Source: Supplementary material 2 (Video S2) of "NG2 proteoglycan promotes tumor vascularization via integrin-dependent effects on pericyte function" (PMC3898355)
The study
The authors ask what the NG2 proteoglycan, carried by pericytes but not by endothelial cells, does in the interaction between these two cell types. They use mouse tumours lacking pericyte NG2 and human cell co-cultures in which pericyte NG2 is knocked down by siRNA.

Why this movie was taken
It is one of a pair of time-lapse movies of co-cultures in Matrigel, one with control pericytes and one with NG2 siRNA-treated pericytes. From the file order and text this should be the NG2 siRNA movie, but no label in the frames confirms it. Human brain microvascular pericytes and human umbilical vein endothelial cells (HUVECs) were mixed 1:4 and seeded on gelled Matrigel. Single panel, greyscale, apparently transmitted light with a relief look; no colour marker separates the two cell types here. The printed clock runs from 00:00 to 03:59, read as hours:minutes; 54 frames, so about 4.5 min apart if evenly spaced. No scale bar in the frames.

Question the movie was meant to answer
How do the cells move, associate and arrange themselves during the first 4 h of co-culture when the pericytes have been treated with NG2 siRNA?

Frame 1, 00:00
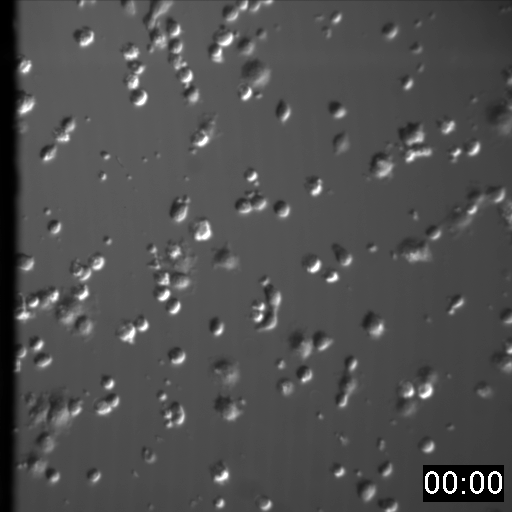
Two human cell types that normally build the microvessel wall together, brain pericytes and HUVECs, have been mixed about 1:4 on Matrigel, a gel rich in laminin and collagen IV. In such cultures, endothelial cells typically grip the matrix through integrins, spread, pull on the gel and one another, and join into cords within hours. Pericytes can move along with them and settle against the cords, helped by endothelial PDGF-B signalling. In other work, pericyte NG2 activates β1 integrins, both on the pericyte itself and on neighbouring endothelial cells. If this is the NG2-siRNA culture, as seems likely, the test is whether the cells still find each other and organise when pericytes make less of it.

At 00:00 the cells have barely begun to engage the gel. Most are rounded and strongly refractile, with few protrusions, as expected of cells recently detached and seeded. A few are already tapered or elongated, so some attachment has probably started. Many sit alone, while others touch in pairs, clumps and short rows; these could be early contacts or simply how the cells settled. Blurred cells lie at other depths. No connected network exists yet, and shape alone cannot tell pericytes from HUVECs.

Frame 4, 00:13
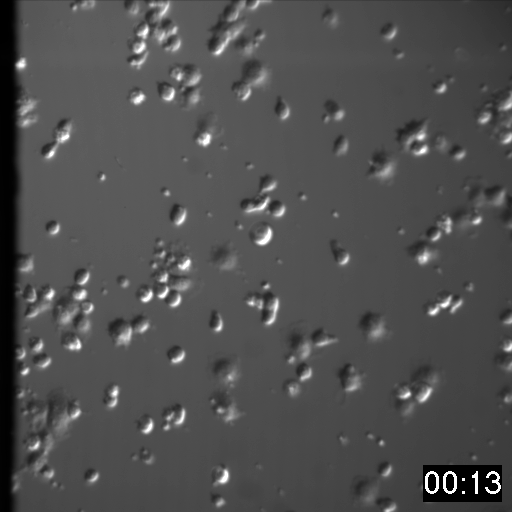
The culture is sorting into cells that have gripped the gel and cells that have not. Several cells stay in place and change shape: one near the centre sharpens into a teardrop, and another beside a blurred clump puts out a pointed process. This is probably the start of integrin-based adhesion and actin-driven protrusion.

Many round cells instead travel several cell diameters within 13 minutes without elongating, too far for ordinary crawling. They are probably still loosely held and are rolling or being carried by fluid. Two such cells cross open gel and end up beside another small group, so passive transport may be making some of the first encounters.

Where cells meet, some contacts seem to hold. A short three-cell chain draws into a compact clump, suggesting cell–cell adhesion and actomyosin tension, and a narrow bridge now joins a pair. The loose rows near the upper edge have rearranged, so at least some early alignments were just how cells settled. No network exists yet, and an NG2 effect cannot be judged.

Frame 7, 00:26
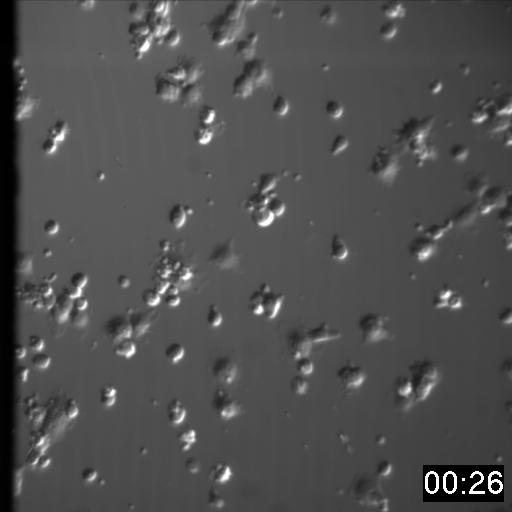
The culture is moving from chance encounters to anchored contacts, with small groups capturing cells and beginning to spread. Left of centre, a rounded cell crosses a gap within one frame interval, meets a pair and then stays. The pair flattens and extends fine processes, suggesting that actin-driven protrusion and integrin grip are taking hold. The large round cell near the centre likewise joins the group above it and remains there.

Many solitary round cells now hold position, so loose transport is less widespread, though a few cells still travel. A blurred lone cell becomes angular, so spreading does not require a neighbour. Toward the right, several cells form a closer oblique row, a possible cord precursor rather than a tube.

Some cells are covered in small bulges, probably blebs from cortical contractility during attachment, although injury or apoptosis is also possible. Contacts remain uneven: one three-cell group tightens, loosens and regroups. These early associations cannot be assigned to either cell type or to NG2 loss.

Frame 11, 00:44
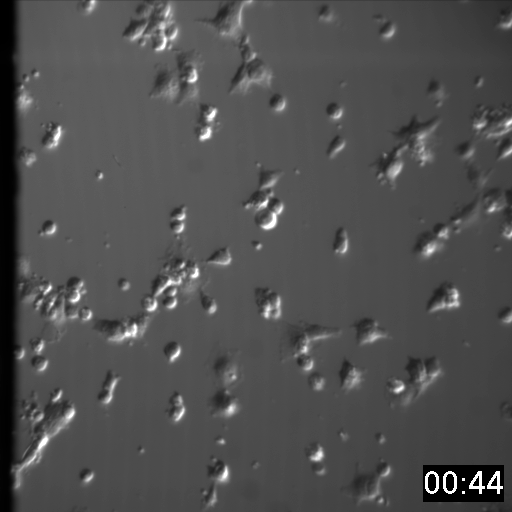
The anchored cells are now pulling on one another, so groups are lengthening into short cord-like segments. Left of centre, the rounded cell beneath a flattened group is drawn up into it over about 15 minutes, and the group reshapes into a narrow bar reaching toward the next clump. At the lower left, spread and rounded cells gather into a long oblique strand. Actomyosin tension across cell–cell contacts and the gel probably drives both changes.

Two cells appear to direct protrusions at the left-central clump. A broad, angular cell sends a fine process toward it, then contracts into a teardrop pointing the same way, while a smaller teardrop cell below extends its tip. Chemical attraction or tension lines in the gel could guide them.

Other cells become star-shaped, but several singles stay round, and a small loose clump is still carried several cell diameters. Adhesion and early grouping therefore proceed in this culture, although without the control their efficiency, and which cells are pericytes, remain unknown.

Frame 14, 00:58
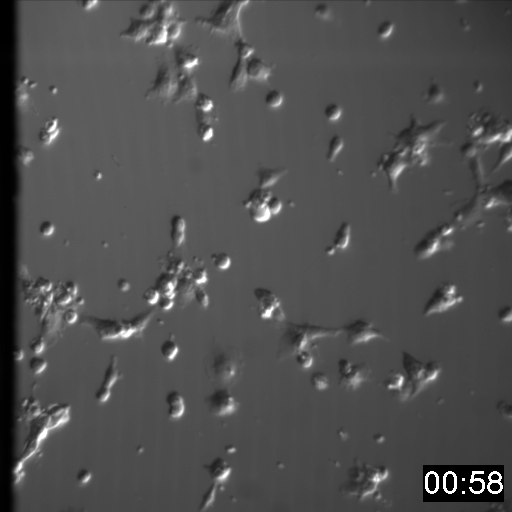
The pulling groups are now being linked by protrusions, so local clumps are starting to act as nodes of a network. The bar-shaped group left of centre extends both ends over about 14 minutes, becoming a taut, concave crescent that nearly or just touches the clumps on either side. That shape suggests actomyosin tension between adhesive ends. In the lower centre, a spread cell's process firms into a bridge to its right-hand neighbour, while the clump on its other side tapers to meet it. Toward the right, an upright extension appears to join the oblique row to the group above, forming a branch.

Protrusion remains reversible. The teardrop cell pointing at the left-central clump rounds up within about 5 minutes and stays smoothly round. It may have lost its grip, or it may be rounding up before division, so the retreat alone does not show that guidance failed. The smaller one below draws against the clump. A star-shaped cell at lower right also loses its points, perhaps through weak adhesion or contraction. These links are cellular cords, not demonstrated tubes, and neither pericyte participation nor an NG2 effect can be identified.

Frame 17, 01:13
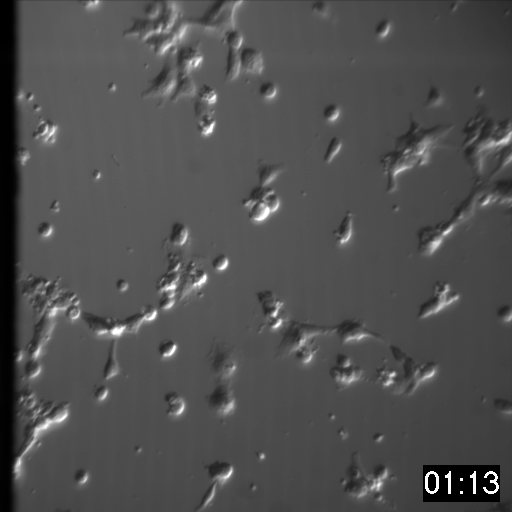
The groups are now joining into a chain under tension, and individual cells are being recruited to it as side branches. Below the crescent left of centre, a spindle-shaped cell lengthens its leading process until it appears to meet the crescent. Its trailing contact thins and parts from the rounded cell it had been touching, so that contact was weaker than the forward grip. This looks like front protrusion with rear contraction, guided perhaps by strain in the gel or by secreted cues.

New bridges also form elsewhere by about 01:04. Near the upper edge, a concave span joins the left-hand clump to the spread cell beside it. Toward the upper right, a thin process from the star-shaped group reaches the group next to it. In the lower centre, a thin process extends to the angular group on its right, nearly or just closing that gap.

The crescent seems to bear load: in the last five minutes a still-round cell slides out of the neighbouring clump along its arm, more likely pulled than crawling. At right, the oblique row tightens into a slimmer cord. Many isolated cells stay round, so organisation remains patchy; pericyte involvement and any NG2 effect remain unresolved.

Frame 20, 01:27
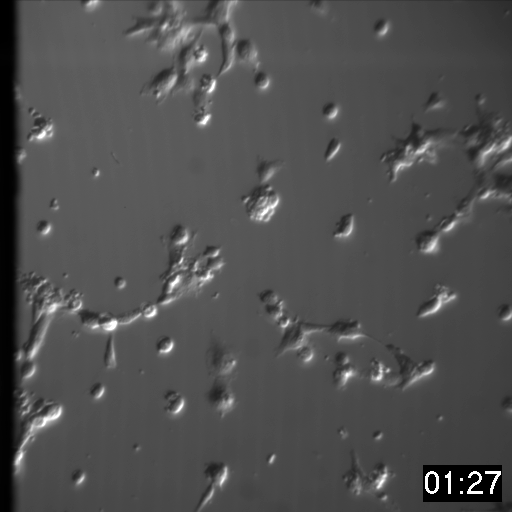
The groups are consolidating into a coarse network, and one cell divides as it joins. The smooth round cell on the far side of the clump left of centre, the former teardrop that rounded up at 00:49, becomes two smaller bodies in its place within one frame interval at about 01:18. Together they cover about 1.3 times the original area, close to the 1.26 expected when a sphere splits evenly. By 01:27 both have spread points and touch the clump. This is most simply mitotic rounding, cytokinesis and re-spreading, so the clump gains two daughters.

On its other side, the clump tapers into a point that meets the still-round cell on the crescent's arm, making the load-bearing chain nearly continuous. The spindle cell below keeps its front close to the crescent while its rear shortens, which supports front grip with actomyosin-driven retraction. Toward the upper right, the star-shaped group adds a second, broader span to its neighbour while its free lower leg shortens. Near the upper edge, an elongated cell stretches into a curved strut reaching the pair below.

The smooth cells of the central cluster become covered in small bulges within about 10 minutes: contractile blebbing or early apoptosis. Cell identity and any NG2 effect stay unresolved.

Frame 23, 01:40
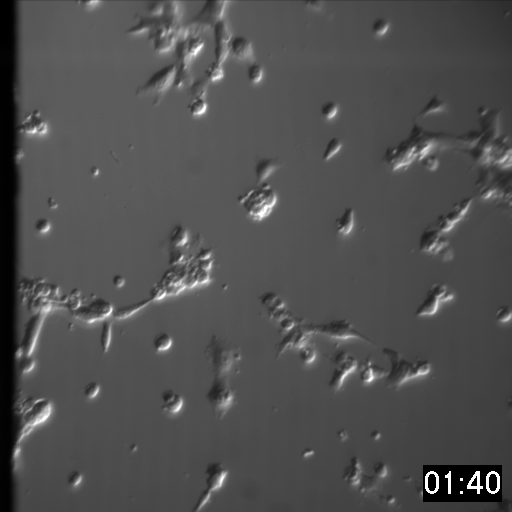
The network is now being remodelled by tension, which tightens its links and strains some of them. In the chain left of centre, the crescent's sag flattens and its bright round cell moves up onto the bar and flattens into it over the last five minutes. The round cell on the arm is drawn back against the neighbouring clump as that clump compacts, withdrawing its thin, spread margin. Actomyosin contraction along adherent cells probably drives this. The spindle cell below moves up with the crescent while its broad rear narrows, suggesting a mechanical attachment or active following.

Elsewhere, contraction loads the weaker contacts. The oblique row at right shortens and only just reaches, or slightly parts from, the group above. In the lower centre, the fine process is pulled straight but still spans, or very nearly spans, the gap to the angular group, whose near margin narrows to meet it. Meanwhile, a small angular cell at upper right extends a process to, or nearly to, the star-shaped group.

The central cluster stays knobbly without dispersing, so blebbing versus early apoptosis remains open. Whether NG2 loss weakens these links cannot be judged without the control.

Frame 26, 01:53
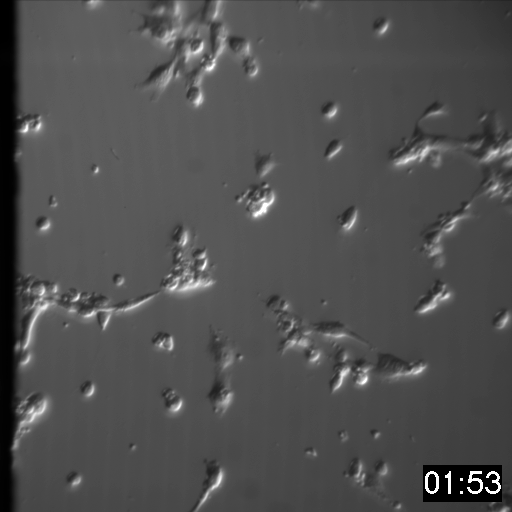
The chain left of centre is becoming a continuous cord while a weaker link elsewhere gives way. The bar and its right arm, separated by a notch at 01:40, now run together. Below them, the spindle cell shortens as its front widens along the cord, forming a wedge: it is probably spreading its adhesion there while actomyosin pulls its rear forward. The clump at the arm's end tightens to a straight lower edge, consistent with load.

In the lower centre, the fine process to the angular group parts by 01:53, leaving small beads in a clear gap. Contraction of both partners probably outpaced adhesion at that thin contact. The oblique row at right, by contrast, regains a fine connection to the group above. Contraction also gathers the upper group, whose nearest round cell has been carried about one cell diameter toward it since 01:27. At upper right, the small angular cell narrows to a curved strut joined to the star-shaped group.

A smooth single below the chain splits partly into two similar lobes within about five minutes, its outline widening by only about a tenth. An incomplete division or a large bleb would both fit. An NG2 effect still cannot be isolated.

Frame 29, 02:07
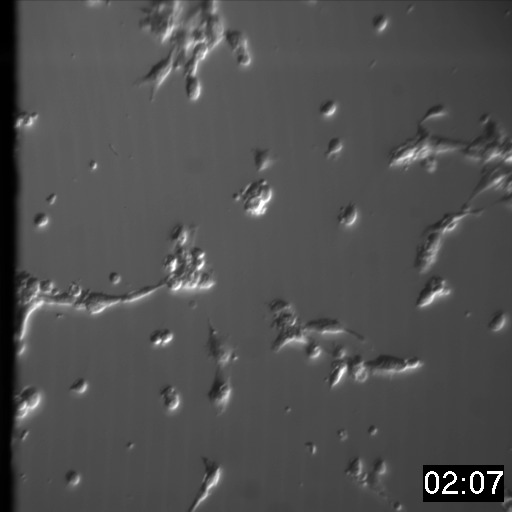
The chain left of centre has absorbed its side cell, so recruitment now ends in incorporation. In about nine minutes, the wedge's hanging tip shortens and the cell flattens along the cord, leaving only a low bulge. This fits adhesion spreading along neighbouring cells while actomyosin retracts the free rear. Rounded cells still sit on the cord, so contact alone does not guarantee flattening.

The same streamlining occurs elsewhere. At right, the knobbly lower end of the oblique row smooths into a tapered segment, and its thin links to the group above are clearer and appear forked. In the lower centre, the broad angular cell narrows in line with its neighbours, while the process that parted at 01:53 shortens on its own side of the gap.

Unattached cells vary: one single at lower left sprouts a point, while two tapered cells right of centre round up. Below the chain, the lobed single now shows two similar rounded halves. It can be followed from one cell, so two chance neighbours are unlikely; its outline is only about 15% larger than at 01:40, so any division is still incomplete. Pericyte identity and any NG2 effect remain unresolved.

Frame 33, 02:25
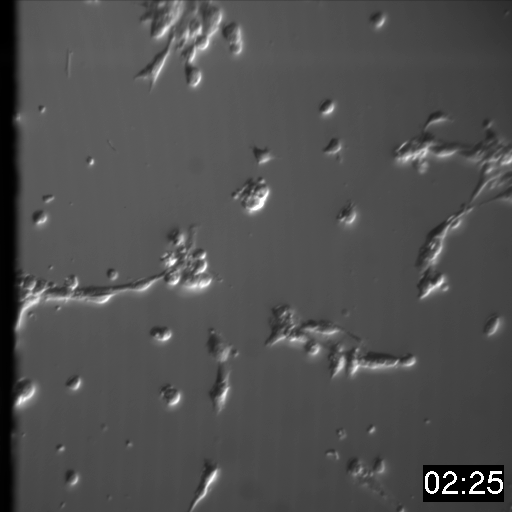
The network is now growing mainly by joining groups that already exist. At right, the small group below the oblique row is drawn up until it meets the row's lower end by about 02:25, extending that cord. Tension through the gel or short protrusions probably closed the gap. In the lower centre, a round cell flattens into an upright form within about nine minutes, and the two neighbouring segments come close enough to touch.

The chain left of centre straightens and slims, consistent with sustained actomyosin tension. The absorbed cell's bulge shifts along it toward the end clump, so the cell is probably still spreading or crawling along its neighbours. Cells in that clump stay rounded, so pull on a node does not make its members spread.

Singles remain changeable: the one at lower left shortens its point, while an angular cell right of centre spreads again. The two halves below the chain press back together instead of separating, as expected of a cleavage that fails or of large blebs being withdrawn. Any NG2 effect remains unresolved.

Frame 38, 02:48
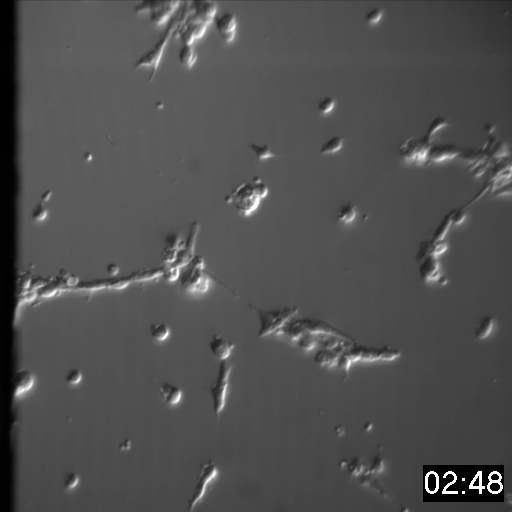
Two cord systems are now reaching for each other across open gel. The clump ending the chain left of centre sends out a hair-thin process, a short stub at first and several times longer by 02:48. The nearest cell of the lower-central group changes from knobbly to a triangle with its own fine tip aimed back. The tips nearly meet, but a join is not clear. Such mutual aim suggests actin-driven protrusions following strained matrix fibres or secreted cues; chance alignment is less likely.

Both partners consolidate meanwhile. The lower-central segments that had only touched merge into one spindle-shaped cord, and the chain's absorbed bulge flattens further. Several rounded cells of the end clump now compact and lose their separate outlines, so the rounding I noted at 02:25 was not lasting. At right, the recruited group shortens into a rounded cord end.

The two halves below the chain are again one round outline with a small lobe, back to its size at 01:40. Either a cleavage has regressed or the lobes were large blebs; shape cannot decide. Most singles stay round; any NG2 effect remains unresolved.

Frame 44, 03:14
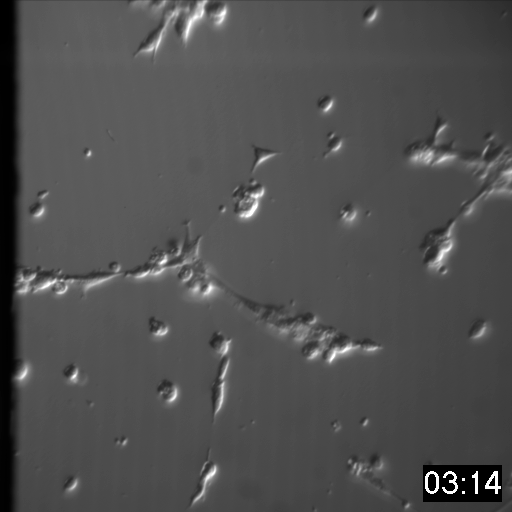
The two cord systems have joined, and tension now passes between them. The fine processes that were nearly touching at 02:48 make a continuous bridge by the next frame, within about five minutes. The triangular cell then stretches into a long taper toward the chain, while the far end of the lower-central cord is drawn inward. That order fits adhesion first, then actomyosin hauling along the new link.

The chain adjusts too: it thins to a narrow neck between the absorbed cell and the end clump, and the absorbed cell pulls into a triangular web, perhaps under load. The clump loosens and its upright process splits into two tips. From one of them a hair-thin thread runs to a small body beside the central cluster, so the node is probing for new anchors.

Reaching continues nearby. The star-shaped cell above the central cluster, which had drawn away from it earlier, extends a process almost back to it, and two elongated cells at lower centre point fine tips at each other across a remaining gap. Near the upper edge, the contracting group carries its attached round cell about one more diameter away as it leaves the field. Several singles stay round or knobbly. Pericyte identity and any NG2 effect remain unresolved.

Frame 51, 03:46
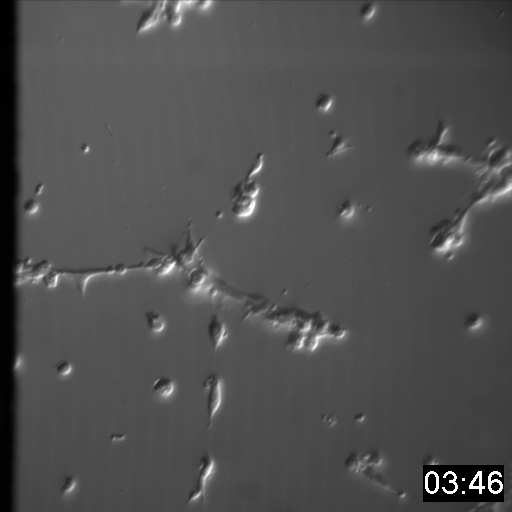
The network is now tightening around one node while that node reaches for new partners. The lower-central cord, hauled along its new bridge, shortens: its tapered far end pulls in and bunches into a rounded clump by about 03:37. On the other side, the chain thins to a taut strand, its web narrowing to a spur, as expected if actomyosin tension is concentrated there while the gel still anchors the spur.

Below the node, a rounded cell and the spindle beneath it draw apart but stay joined by a faint thread; the upper cell sharpens and rises slightly as the spindle becomes lumpy, then shortens. By about 03:37 another thread links the upper cell to the node, which sends a process down, and a third spans the gap between the spindle and the neighbour it faced at 03:14. A third branch is therefore forming as a string of cells held by fine threads. The hair-thin thread toward the central cluster persists, and the star-shaped cell there has met the cluster, retracted its side points and aligned against it.

At right, the cord draws its end clump inward. Cell identity and any NG2 effect remain unresolved.

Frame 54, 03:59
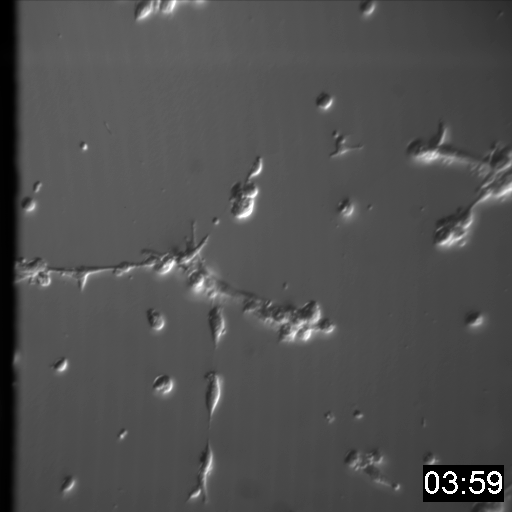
The node's third branch is becoming continuous as fine threads between separated cells shorten. Directly below the node, the tapered cell rises and lengthens until its upper tip reaches, or almost reaches, the node. Farther down, the thread between the spindle's lower tip and its neighbour persists while the neighbour sharpens toward it and the open gap shrinks by roughly a third by 03:59. The faint thread between the two upper cells also remains. This again fits protrusion and adhesion preceding actomyosin pull, with threads serving as the first load-bearing links.

Toward the central cluster, the node's oblique process lengthens while a small body on the connecting line moves nodeward, probably under tension. Existing cords keep contracting: the lower-central cord's far end bunches inward, and the right-hand end clump is drawn closer to its cord.

By four hours, this culture has built a coarse, incomplete network with clumped ends, while several singles remain round. Its cells can therefore connect, but pericyte placement, lumen formation and any NG2 deficit cannot be judged without identity markers and the control.

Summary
Cells on Matrigel organise by gripping the gel, extending protrusions, adhering to neighbours and contracting; actomyosin tension is inferred from shape changes. At 00:00 most cells are round, in singles or loose groups. Until about 00:26 many drift, probably passively, while others anchor and spread. From 00:44 to 01:13 groups lengthen and protrusions bridge them into a chain. At about 01:18 one rounded cell beside it appears to divide, and both daughters attach. By 01:53 a fine link in the lower-central group parts. The chain absorbs a side cell by 02:07 and becomes a straight, slim cord. By 02:48 fine processes from this cord and the lower-central group nearly meet; they join within about five minutes, and the latter cord is hauled inward and bunches. Meanwhile the upper group contracts almost out of the field, carrying an attached round cell several cell diameters. By 03:59 a branched node holds two main cords and a near-continuous third branch strung on fine threads, with a separate network at right. Several singles remain round. Assembly therefore combines recruitment of cells with merging of groups, and continuing contraction leaves a sparse, coarse pattern. No lumen is demonstrated.

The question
The movie answers this partly. It shows how the mixed population moves and arranges itself: scattered cells (00:00) form local groups with bridges (00:58), a chain (01:40), a taut cord reaching toward another (02:48), then a branched, incomplete network with clumped ends (03:59). If this is the NG2-siRNA culture, reduced pericyte NG2 does not abolish early cord formation. The paper's companion movie, presumably the control, has a chain across much of its field by 00:58, closed loops by 01:18 and more continuous cords at 03:59. That direction fits weaker assembly with less NG2. However, the companion starts with roughly a fifth more detectable bodies, there is one field of each, and neither identity nor knockdown is shown, so density could explain it. Nor does the movie show how pericytes associate with endothelial cells, because the two types cannot be distinguished. The round singles and clumps cannot be attributed to NG2 loss.

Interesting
First, the gel itself may be deforming. Between 00:13 and 03:59 a small embedded-looking particle at upper left shifts about two cell diameters up and to the left, while a round cell in the upper middle shifts less than one, and a lower-left single shifts about one and a half, left and slightly down. Uniform stage drift would not do this, though loose cells could drift independently. In other Matrigel cultures, patterning slows when myosin II is inhibited (PMC6834294). Moderate confidence; embedded beads and traction mapping, with and without blebbistatin, would test it.

Second, distant groups join by thin processes before moving together (02:48 to 03:59). I am confident of the order, not the cue. Modelling shows that cells pulling on the matrix and responding to its strain can build such networks (PMC4133044), but secreted cues remain possible. Laser-cutting a bridge would test load; blocking VEGF or PDGF signalling would test chemical guidance.

Third, roundness has several meanings here. One round cell probably divides; another partly splits from 01:49 and rejoins by about 02:30; others stay round for four hours, and the central cluster stays compact and knobbly. The last could be poorly adhesive pericytes, unspread HUVECs or dying cells. Low confidence; separate cell labels, a chromatin marker, caspase and viability reporters, and integrin activation with a matched control would distinguish these.

